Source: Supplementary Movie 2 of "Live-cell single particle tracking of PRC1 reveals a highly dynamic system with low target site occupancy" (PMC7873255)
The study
The authors add a HaloTag to subunits of the chromatin regulator PRC1 in live mouse embryonic stem cells and follow single molecules to measure how they move and bind chromatin. Other HaloTag proteins are filmed for comparison.

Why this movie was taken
It is an example of the fast (67 Hz) tracking data for one comparison protein, histone H2B-HaloTag, stably expressed from a randomly integrated transgene. Cells are untreated apart from labelling with the photoactivatable dye PA-Halo-JF549. The single greyscale channel shows this dye; only molecules activated by 405 nm light are visible under 561 nm excitation, and activation is kept low so that few show at once. A spot can disappear through bleaching or by leaving focus. Inclined-sheet (HILO) illumination, 15 ms exposures, 37 °C. The movie is cropped to a region containing cells and cut to half the usual length: 2000 frames, about 30 s, time printed in seconds. Scale bar 5 µm. Nuclei are not marked.

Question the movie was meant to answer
How do individual H2B-HaloTag molecules move, and for how long can each be seen?

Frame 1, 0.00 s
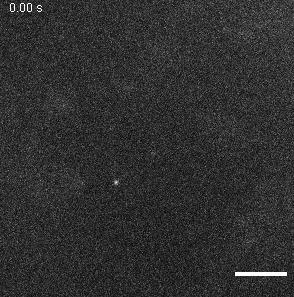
Histone H2B is one of the core proteins around which these embryonic stem cells wrap their DNA. Paired with H2A, it is assembled into nucleosomes, and work in other cells shows that most of it then stays there for hours; in single-molecule tracking of human cells, H2B-HaloTag is overwhelmingly bound, with a small, fast-diffusing remainder (PMC5809147). An incorporated H2B should therefore move only as its chromatin fibre jiggles, over tens to hundreds of nanometres within seconds, whereas a free one would cross roughly a micrometre in a few 15 ms exposures and often blur. That makes H2B a reference for stable chromatin binding, against which PRC1 subunits can be judged. Here the tagged copies come from a transgene alongside untagged H2B, and only the few whose dye has been photoactivated are visible.

At the start, one molecule stands out as a compact, diffraction-limited spot, as expected of H2B held in a nucleosome, though one frame cannot prove binding. A much fainter possible spot lies about 4.5 µm away, and weak haze elsewhere is probably out-of-focus molecules or cell background. The dark surroundings surely contain abundant unactivated H2B in nuclei whose borders cannot be drawn in a single exposure. The next frames will test whether this molecule stays put and how long its dye lasts.

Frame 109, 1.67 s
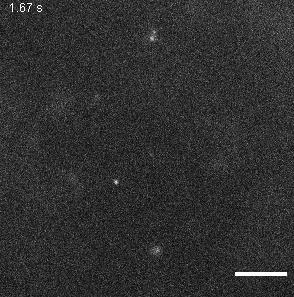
The H2B molecule seen at the start is almost certainly held in chromatin: it stays in place to within about 0.1 µm for 1.67 s, roughly 110 exposures. Free H2B, at several µm²/s, would have wandered micrometres and left focus. This strengthens the nucleosome reading, with chromatin itself barely moving here over this time. The dye has not bleached, so its lifetime is at least this long.

A mobile H2B probably passes right beside it. A bright molecule appears within a micrometre of the held one at 0.93 s, is about 1 µm further on 0.06 s later, and is then lost, while its neighbour does not move. Several other molecules flash up elsewhere, some as bright as the held one, and are gone by the next sampled exposure, too soon to classify individually.

More become visible within the last 0.3 s. One signal has two maxima about 0.6 µm apart, either two neighbouring H2Bs or one that moved during the exposure. Another, far from it, is broader, so probably out of focus or mobile. Photoactivation or entry into focus could explain both. The faint signal noted at the start is detectable near one site, though not in every exposure, until about 1.7 s, so it is probably bound H2B slightly out of focus.

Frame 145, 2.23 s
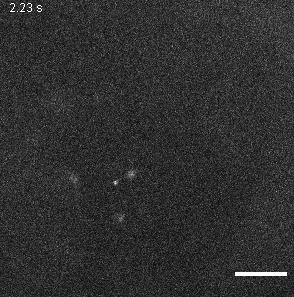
The H2B pool now shows two modes of movement. Most of the trackable molecules behave as if built into nucleosomes: the original one is still in place at 2.23 s, about 150 exposures, with only tens of nanometres of apparent jitter. A second, visible from 1.80 s about 3.4 µm away, keeps its position for more than 0.4 s, although it is broader, as if its chromatin lay slightly off the focal plane.

The two-peaked signal behaves differently. It lies about 1.4 µm away 0.06 s later, but then lingers: it stays within about 0.3 µm to 1.92 s, apart from a smear at 1.86 s, and is gone by 1.98 s. If it is one molecule, the hop implies several µm²/s and the pause suggests free H2B that was briefly slowed or engaged; a mobile molecule followed by a separate, slower one fits as well.

The broad signal seen far from it at 1.67 s faded without moving appreciably, so it was probably chromatin-bound but out of focus. A broad new molecule 1.7 µm from the original was not seen at 2.11 s, so its mobility is still undetermined.

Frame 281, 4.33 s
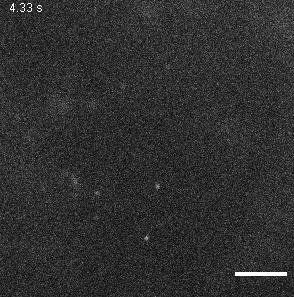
The visible H2B molecules are being replaced through dye loss and fresh photoactivation, while the chromatin-held ones keep their places. The original molecule stays sharp and in place to 3.16 s (just over 200 exposures) and is gone at 3.22 s with no prior drift, so bleaching is likeliest, since nucleosomal H2B rarely dissociates within seconds. The second outlasts it, remaining until about 3.7 s, 1.9 s in total.

A third, dimmer one holds one site from about 2.5 s to 4.33 s, dropping close to the detection limit around 3.2 s. A fourth, fainter still, lights up near 3.7 s and holds its site.

Free H2B is seen more clearly here. One molecule is probably followed through four sampled exposures from 2.72 to 2.91 s, taking steps of about 0.8, 1.4 and 0.5 µm in 0.06 s each, or roughly 4 µm²/s. The slightly smeared molecule of 2.60 s is about 1.5 µm away 0.06 s later and then lost, so it was probably mobile too. The broad molecule of 2.23 s is absent from its place by 2.60 s and cannot be linked to it. A very bright, compact spot seen only at 3.96 s stays unclassified.

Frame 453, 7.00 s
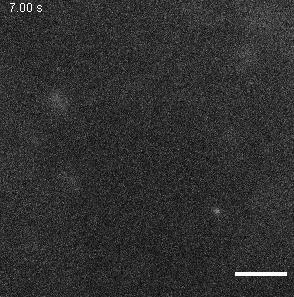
Chromatin keeps holding individual H2B molecules in place while bleaching and activation change which ones can be seen. One molecule visible at 4.33 s, on the same site since about 2.5 s, stays within about 0.25 µm until 6.81 s and is gone at 7.00 s: 4.3 s in all, roughly 280 exposures and the longest clear example so far, as nucleosomal H2B with a finite dye lifetime should be. It dims for a time around 5.2 s without moving sideways, so chromatin may have carried it slightly out of focus. Another, near the edge of a darker area that is probably a nucleus, holds its site to 6.44 s, and the faint one that lit near 3.7 s also remains. A brighter newcomer keeps its place from 6.19 to 7.00 s.

A very bright molecule at 6.13 s has been held within about 0.1 µm since 5.94 s before it is lost, so it was bound at least briefly. The brightest at 5.20 s is caught only once. Compactness in one exposure does not settle such cases, because HaloTag-3xNLS, a freely diffusing protein filmed the same way, is often as compact. A broad patch present only at 7.00 s could be an out-of-focus or freely moving molecule.

Two hazy patches persist throughout, outlasting most individual molecules, so they now look more like cell background than out-of-focus H2B.

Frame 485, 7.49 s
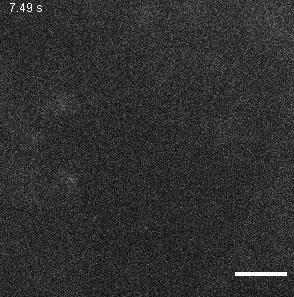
Chromatin still holds H2B in place, and another bound molecule has now reached the end of its visible life. The bright newcomer of the last interval, in view since 6.19 s, stays within about 0.1 µm of its site until 7.25 s, roughly 70 exposures, and is missing at 7.31 s. It disappears without drifting or broadening first, so dye bleaching is likelier than release from the nucleosome or slow defocus. Its shorter visible time than the original molecule's fits bleaching as a chance event.

Two compact molecules appear at 7.18 and 7.31 s and are missing at the next sampled times. The first probably lay about 0.5 µm away 0.06 s earlier, more than the held molecules move, so it may be mobile or only loosely held; the second cannot be classified. A fainter one keeps roughly one site from 7.31 to 7.49 s, and the dim one that lit near 3.7 s is still in place.

The two hazes persist, but sharper points come and go inside them, shifting by about 0.5 µm in one. My background reading is therefore less secure: these could be H2B molecules over background, or fluctuating cellular fluorescence.

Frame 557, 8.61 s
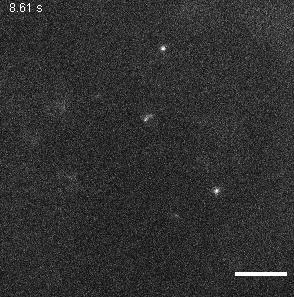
Chromatin again holds one H2B molecule while a free one probably passes through view. The held molecule appears abruptly between 8.05 and 8.11 s and keeps its site to within about 0.1 µm to 8.61 s, roughly 30 exposures, as expected of nucleosomal H2B. Its sudden full brightness fits photoactivation of one dye already in place. A dim one from 7.31 s also kept its site until about 8.05 s.

A bright H2B appears only at 7.68 s. A broader one seen then can be traced back to 7.55 s, shifting by about 0.4 and 0.7 µm between sampled exposures, so it is either mobile or several molecules. Two faint spots, at 7.68 and 7.86 s, lie about 1.2 µm apart: one freely diffusing H2B could cover that, but so could two separate molecules.

At 8.61 s one newcomer is compact and has been in place since 8.55 s, whereas another is drawn out over nearly 1 µm. A similarly stretched signal lay about 1.6 µm from the latter 0.06 s before. One molecule moving at roughly 10 µm²/s explains both the smearing and the jump, so this is probably free H2B, although separate molecules cannot be excluded.

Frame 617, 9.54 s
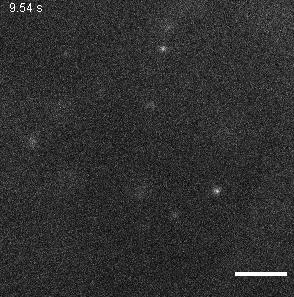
Chromatin is holding at least three H2B molecules still at once. The molecule already in place at 8.24 s and the compact newcomer of 8.61 s both stay within about 0.1 µm of their sites to 9.54 s, giving at least 1.3 s and 0.9 s of visibility. They lie nearly 15 µm apart, more than a typical stem-cell nucleus spans, so they are probably in different cells. Both fall to about half their brightness from 8.98 to 9.10 s without moving sideways; a small shared focus or illumination change could explain that, and neither was released. A third, much fainter molecule keeps its place throughout, probably bound slightly out of focus.

The stretched signal is gone by 8.67 s, as expected if it was free H2B that left the focal plane, though bleaching would look the same.

A diffuse signal holds roughly one place at 9.41 and 9.54 s, so out-of-focus bound H2B is likelier than free diffusion. One haze brightens to a soft, stationary point from about 8.9 s, perhaps another such molecule over background.

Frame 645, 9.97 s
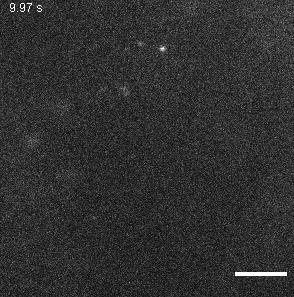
Chromatin keeps one of the two bright H2B molecules in place while the other goes dark. The survivor stays within about 0.1 µm of its site to 9.97 s, so it has been visible for at least 1.36 s. It weakens at 9.85 s but is bright again at 9.91 s, so a brief dimming need not mean release. The other is still compact at 9.54 s and missing at 9.60 s, within about four exposures. With no drift or broadening seen beforehand, bleaching is likelier than slow defocus, and this H2B is probably still nucleosomal.

A diffuse signal about 2 µm from the survivor keeps its place until 9.66 s and is gone by 9.78 s, fitting bound H2B slightly out of focus.

A compact molecule appears only at 9.66 s. At 9.97 s an irregular, broader signal lies about 2.4 µm from that site; the gap is too long to link them. It may be free H2B moving during the exposure, or defocused bound H2B. A faint newcomer near the survivor is also unclassified.

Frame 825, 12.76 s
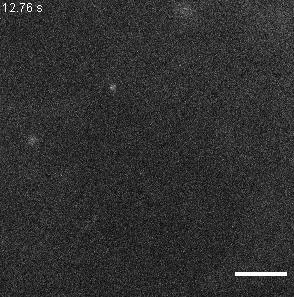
Chromatin holds one bright H2B molecule at nearly the same site for about 4 s. The survivor, in view since 8.55 s, stays within about 0.2 µm to 12.51 s (roughly 255 exposures), close to the 4.3 s of the dimmer molecule lost before 7 s. Its brightness falls to about half by 10.3 s and stays near that level, while its place does not change. The site may have settled slightly off focus, or the dye may have changed state; bleaching is the likeliest end.

Other bound molecules come and go around it. A very bright one holds its site to within 0.05 µm from 11.46 to 11.83 s, another stays near its site from 10.40 to 10.53 s, and a fainter one lasts from 10.16 to 11.64 s. The dim signal that lit near 3.7 s is still in place.

The irregular signal of 9.97 s is gone by 10.40 s, when two weak spots lie 1.3–2 µm away; none can be linked. Two bright molecules at 12.26 s are seen only once, and a new one at 12.76 s is unclassified. The two hazes present from the start have largely faded. The soft point that brightened near 8.9 s holds its place instead, probably bound H2B out of focus or cellular fluorescence.

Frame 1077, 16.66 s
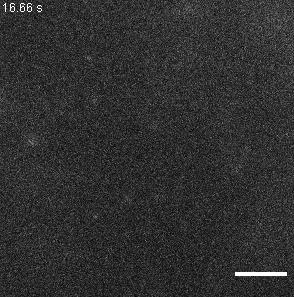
Chromatin keeps one dim, compact H2B molecule in place while its neighbours in view change. This molecule is the signal that lit near 3.7 s: averaged over half-seconds it is visible on the same site throughout this interval, within about 0.2 µm, and its gaps in single exposures reflect its dimness rather than release. That is about 13 s of visibility, far longer than any bright molecule, so either a weakly excited, slowly bleaching dye or an unrelated fluorophore must be considered.

A second compact molecule about 1 µm away, in view from 13.87 to 14.37 s, is gone by 14.74 s while the first remains, showing that neighbouring H2Bs are lost from view independently, most simply by bleaching. Elsewhere one site is bright from 12.82 to 13.00 s, weakly visible at 13.44 s and bright again at 14.18 s. The PA-JF549 dye is known to blink over seconds (PMC7536177), so this may be one bound H2B, unless a neighbour was activated.

The bright molecule of 14.06 s is not stationary: signals 0.7 and then 0.9 µm further on follow at 14.12 and 14.18 s, as a free H2B at 2–3 µm²/s would produce. The unclassified molecule of 12.76 s is missing by 13.37 s, and several faint signals at 16.66 s remain unclassified. The two hazes now in view are not the early pair; they strengthened after about 9 and 12 s.

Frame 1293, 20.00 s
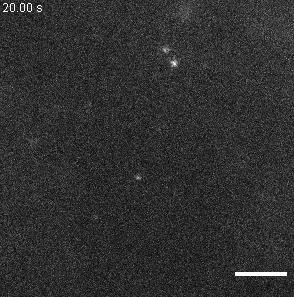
Chromatin holds several H2B molecules at once in this interval. The dim signal that lit near 3.7 s stays within about 0.1–0.2 µm to 20.00 s; it weakens around 18.33 s but is still present on average, so it probably left focus slightly or its dye dimmed. Around 17–18 s other molecules join it, including three that each keep their sites for about 1 s, and a bright one elsewhere stays within 0.1 µm from 17.96 to 18.33 s before it is lost abruptly. Sparse activation thus sometimes lights several bound H2Bs together.

A bright H2B at 17.77 s is probably the weaker, slightly elongated one about 0.5 µm away at 18.33 s. Signal near this site runs from about 17.1 to 18.5 s, wandering by up to about 0.4 µm and fluctuating in brightness, and is gone by 18.89 s. This is much less than free diffusion would give, so local chromatin motion is likelier, unless neighbours were activated. 

Two bright signals 1.5 µm apart, and a third elsewhere, are newly visible at 20.00 s. Their binding is untested, although the first of the pair was already there at 19.94 s.

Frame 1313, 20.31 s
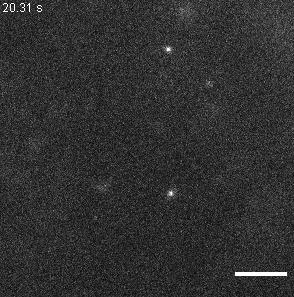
Chromatin now passes the test left open at 20.00 s: the close pair are two separate H2B molecules, both probably bound. Both are still in view at 20.06 s. The first shifts by about 0.2 µm, then stays within about 0.1 µm to 20.31 s (about 20 exposures) and sharpens, as if its chromatin moved slightly into focus. The second keeps its place but dims, and is gone by 20.12 s, through bleaching partway through an exposure or slight defocus.

Another H2B, 3 µm from the survivor, holds its site from 20.06 to 20.19 s. By 20.25 s it is dim and about 0.3 µm away, then missing, so it may have left focus with its chromatin; release followed by free diffusion would be expected to carry it further.

The isolated molecule of 20.00 s is missing at 20.06 s. A broad newcomer keeps its place from 20.25 to 20.31 s, perhaps bound out of focus. A bright, compact H2B at 20.31 s is still unclassified.

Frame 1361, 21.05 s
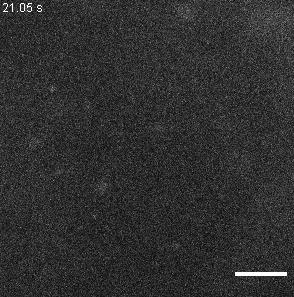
Chromatin keeps one of the two bright H2B molecules of 20.31 s in place, while the other is quickly lost and may be mobile. The lasting one, the survivor of the close pair, stays compact near its site until 20.99 s, so it has been visible for just over 1 s (roughly 70 exposures), as expected of nucleosomal H2B. It drops from nearly full brightness to nothing by 21.05 s without having moved sideways, so bleaching is likeliest.

The other is missing by 20.37 s. A broad, weak signal lies about 1.2 µm away at 20.56 s, a sharp bright one 0.5 µm from that at 20.62 s, and a faint one about 0.7 µm further at 20.68 s. One mobile H2B moving in and out of focus would look like this, but unrelated molecules fit as well.

The broad newcomer of 20.25 s is still in place at 20.43 s and through to 21.05 s, so it is probably bound H2B lying out of focus. A compact H2B appears at 20.43 s on the site that flashed at 12.8–14.2 s, perhaps the same blinking dye or a neighbour. By 21.05 s only faint signals remain. Sparse activation explains this lull without any loss of H2B from chromatin.

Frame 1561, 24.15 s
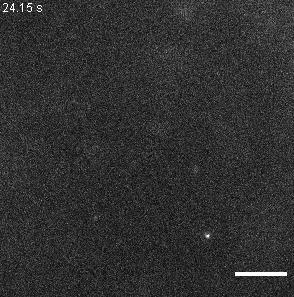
Chromatin holds three of the faint H2B signals present at 21.05 s. One diffuse and two compact, they each stay within about 0.2–0.3 µm of their sites to about 22.1 s, so slow chromatin motion fits far better than free diffusion. The diffuse one is the broad newcomer of 20.25 s, now held for almost 2 s and probably bound H2B out of focus.

The diffuse one and one compact one are lost within about 0.2 s of each other near 22.1 s. The other compact one, lit since about 3.7 s, does not disappear with them: it remains on its site to 24.15 s when exposures are averaged. A shared focus shift is therefore unlikely, and separate bleaching is the simplest reading.

A broad newcomer keeps its place from about 23.5 to 24.15 s while dimming, another probable bound H2B. Compact molecules at 23.10 and 23.65 s appear only once. The bright, sharp H2B of 24.15 s has been in view since 23.72 s and has stayed within about 0.4 µm, so it too is probably held in chromatin, on a stretch that moves more than most.

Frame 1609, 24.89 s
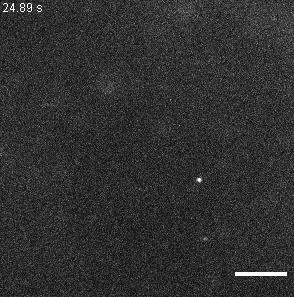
Chromatin keeps the bright H2B of 24.15 s close to its site. The molecule is visible to 24.89 s, roughly 75 exposures since it lit at 23.72 s, and wanders within about 0.5 µm, whereas free H2B would have travelled micrometres. A dim bound signal in the same darker area, probably the same nucleus, holds still to within about 0.1 µm meanwhile, so this is local chromatin motion rather than movement of the stage or whole nucleus. Its brightness falls to about half near 24.2 s and stays there while the spot remains compact, so it may have shifted slightly along the focus axis, or one of two overlapping dyes may have bleached.

The broad newcomer of 23.65 s is gone by 24.27 s. Another dim H2B, seen at 24.27 and 24.40 s, shifts only 0.3–0.4 µm before vanishing, so brief binding or slow chromatin motion is possible.

Diffuse signals at 24.40, 24.77 and 24.89 s cannot be linked; defocused or mobile H2B would fit. A very bright, compact H2B at 24.89 s is newly visible and unclassified.

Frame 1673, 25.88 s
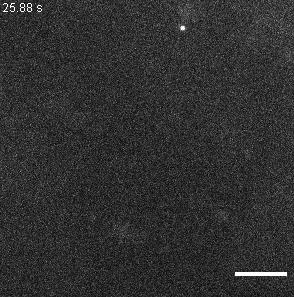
Chromatin holds the H2B that lit at 23.72 s until 25.33 s, 1.6 s in total and roughly 100 exposures. It shifts by a further 0.2–0.3 µm while staying compact and ends close to where it began, so its site wanders locally rather than travelling. It is missing by 25.39 s, most simply through bleaching, although it weakens in the last exposures and defocus is also possible. The very bright H2B of 24.89 s is gone by 24.96 s, so its binding remains untested.

The dim signal that lit near 3.7 s is still on its site, too weak to be seen in every exposure; its late onset shows that it is not fixed background.

Of the two other molecules at 25.70 s, one is weakly visible near the same place from 25.64 to 25.76 s and the other only once. A diffuse signal at 25.88 s lies about 1.7 µm from one of these: a freely diffusing H2B could cover that in 0.18 s, but so could two separate, defocused molecules. The bright, compact H2B of 25.88 s appeared at 25.76 s and has not moved measurably since, an early sign of binding.

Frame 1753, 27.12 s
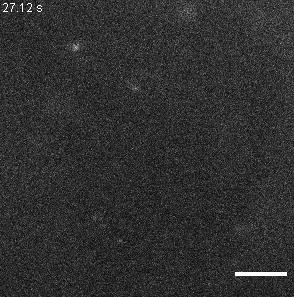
Chromatin has kept the bright H2B of 25.88 s in place, confirming the early sign of binding. It stays compact and within about 0.1 µm of its site to 26.32 s (0.56 s since it appeared, roughly 35 exposures) and is missing at 26.38 s. Its brightness halves near 26.1 s and then holds steady before the final loss. Without sideways drift, a slight axial shift followed by bleaching fits, as would two overlapping dyes bleaching in turn.

The dim signal that lit near 3.7 s remains on its site.

A diffuse signal at 26.50 s and a compact H2B at 26.94 s lie about 1.7 µm apart, and between them in space a molecule is bright at 26.75 s and faint at 26.81 s. One slowly diffusing H2B moving in and out of focus could produce this series, but it is not seen at 26.63–26.69 s, so the link is uncertain.

The weak, slightly drawn-out signal at 27.12 s is probably free H2B: signals 1.4 and 1.3 µm apart lead to it at 27.00, 27.06 and 27.12 s, or about 7 µm²/s, with the molecule dimming as it goes. A broader molecule newly prominent at 27.12 s could be defocused, bound H2B or mobile.

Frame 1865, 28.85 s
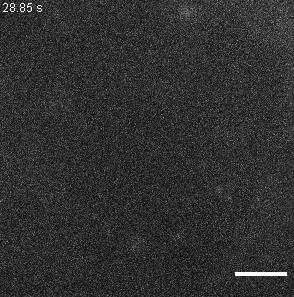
Chromatin still holds several H2B molecules in place, most of them dim. The signal that lit near 3.7 s stays within about 0.2 µm of its site to 28.85 s. A second, about 2 µm away, lights at 27.99 s and keeps its place to 28.85 s; its abrupt onset fits activation of a bound molecule rather than fixed background. A third, diffuse one stays within about 0.3 µm from about 28.2 to 28.85 s, probably bound H2B out of focus.

The bright, compact molecule of 27.68 s is also held. It is faint from 27.49 s, sharpens by 27.68 s and lasts to 27.80 s, shifting only about 0.3 µm, as if its chromatin moved into focus before the dye was lost.

The drawn-out H2B of 27.12 s is not seen again, as expected of a free molecule. The broader one stays near its place, on and off, until 27.31 s, so brief or out-of-focus binding is possible. At 28.11 s a bright molecule appears, followed 0.06 s later by one 0.65 µm away, and then nothing; one mobile H2B would explain this. Two weak newcomers at 28.85 s are unclassified. The shortage of bright molecules fits sparse activation and bleaching without H2B leaving chromatin.

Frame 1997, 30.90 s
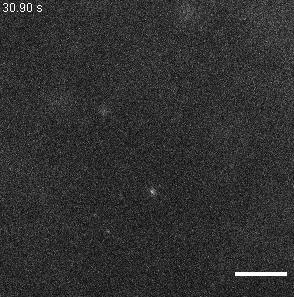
Chromatin probably still holds the two faint H2B signals about 2 µm apart at 28.85 s. Both stay within about 0.2 µm of their sites to 30.90 s. The second has now been visible for 2.9 s. The first has lasted about 27 s since it lit near 3.7 s. Both switched on during the movie, which argues against fixed background. The first outlasts every bright molecule several-fold, so it is either bound H2B whose weakly emitting dye bleaches slowly, or a different photostable fluorophore.

The diffuse third signal keeps its place until 29.54 s, over 1 s in all, and is missing at 29.85 s, so it was probably bound H2B out of focus that bleached. One weak newcomer of 28.85 s holds its site to 29.29 s; the other is already gone.

The bright, compact H2B of 30.59 s is probably free: signals at 30.53, 30.59 and 30.65 s lie 0.7 and 0.9 µm apart in turn, about 3 µm²/s, and the last is dim. Another at 30.90 s, about 3 µm from the 30.59 s position, cannot be linked to it with confidence.

Across the movie, the clearest bound H2Bs remain near one site for a few tenths of a second to about 4 s; dye lifetime, rather than nucleosome stability, probably sets that limit.

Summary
H2B is a core nucleosome protein, and work in other cells shows that most of it stays in chromatin for hours while a small pool diffuses. In these stem cells, the molecules that could be followed for long behaved as chromatin-bound. The first kept its place from 0.00 to 3.16 s, one held its site from about 2.5 to 6.8 s, and another from 8.55 to 12.51 s. Several appeared and vanished abruptly without moving sideways, as single dyes do when they are activated and bleached, so turnover of spots reflects the dye more than the histone.

Mobile H2B was also present, and more often than single glimpses suggested. Short-lived signals recur 0.5–1.7 µm away in the next sampled exposure, 0.06 s later, about eight times as often as chance predicts. The clearest series, at 2.72–2.91, 14.06–14.18, 27.00–27.12 and 30.53–30.65 s, imply roughly 2–7 µm²/s.

Long-lived hazes rise and fade over seconds, mostly beside the darker area that is probably a nucleus; they may be cytoplasmic fluorescence.

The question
The movie answers it in part. Bound H2B moves little: clear molecules stay within about 0.1–0.2 µm for up to hundreds of exposures. Checked at exposures 0.06 s apart, 67% of bright H2B signals are found again within about 0.4 µm at the next check and 44% after 0.5 s, against 18% and 3% for freely diffusing HaloTag-3xNLS filmed the same way. Yet most separate bright appearances, about 64%, are seen at one check only. Bleaching at the rate of the held molecules would rarely do this, so many are probably mobile or briefly in focus; one free molecule can be counted several times.

Bound molecules stay visible for a few tenths of a second to about 4 s, with one dim exception of about 27 s. These times are limited by bleaching, blinking and focus, so they do not measure residence on DNA. Bound and free fractions need every exposure from many cells and a correction for molecules leaving focus.

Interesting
First, one bound H2B wandered over about half a micrometre (23.72–25.33 s) and returned, while a dim bound signal in what is probably the same nucleus stayed within about 0.1 µm. That makes stage or whole-nucleus motion unlikely and suggests that some chromatin is locally more mobile. I am moderately sure; tracking many loci with a DNA label would test it.

Second, the mobile H2B may be awaiting deposition, perhaps enlarged by the transgene. I am fairly sure mobile molecules exist, less sure of any single link, and the movie does not show where they come from. Comparing endogenously tagged H2B and cell-cycle stages would help.

Third, one dim spot is absent at first, lights near 3.7 s and stays within about 0.2 µm to the end, some 27 s. It is therefore not fixed background. It could be bound H2B with a weakly excited, slowly bleaching dye, or another fluorophore switched on by the light. Undyed cells and cells without 405 nm light would decide.

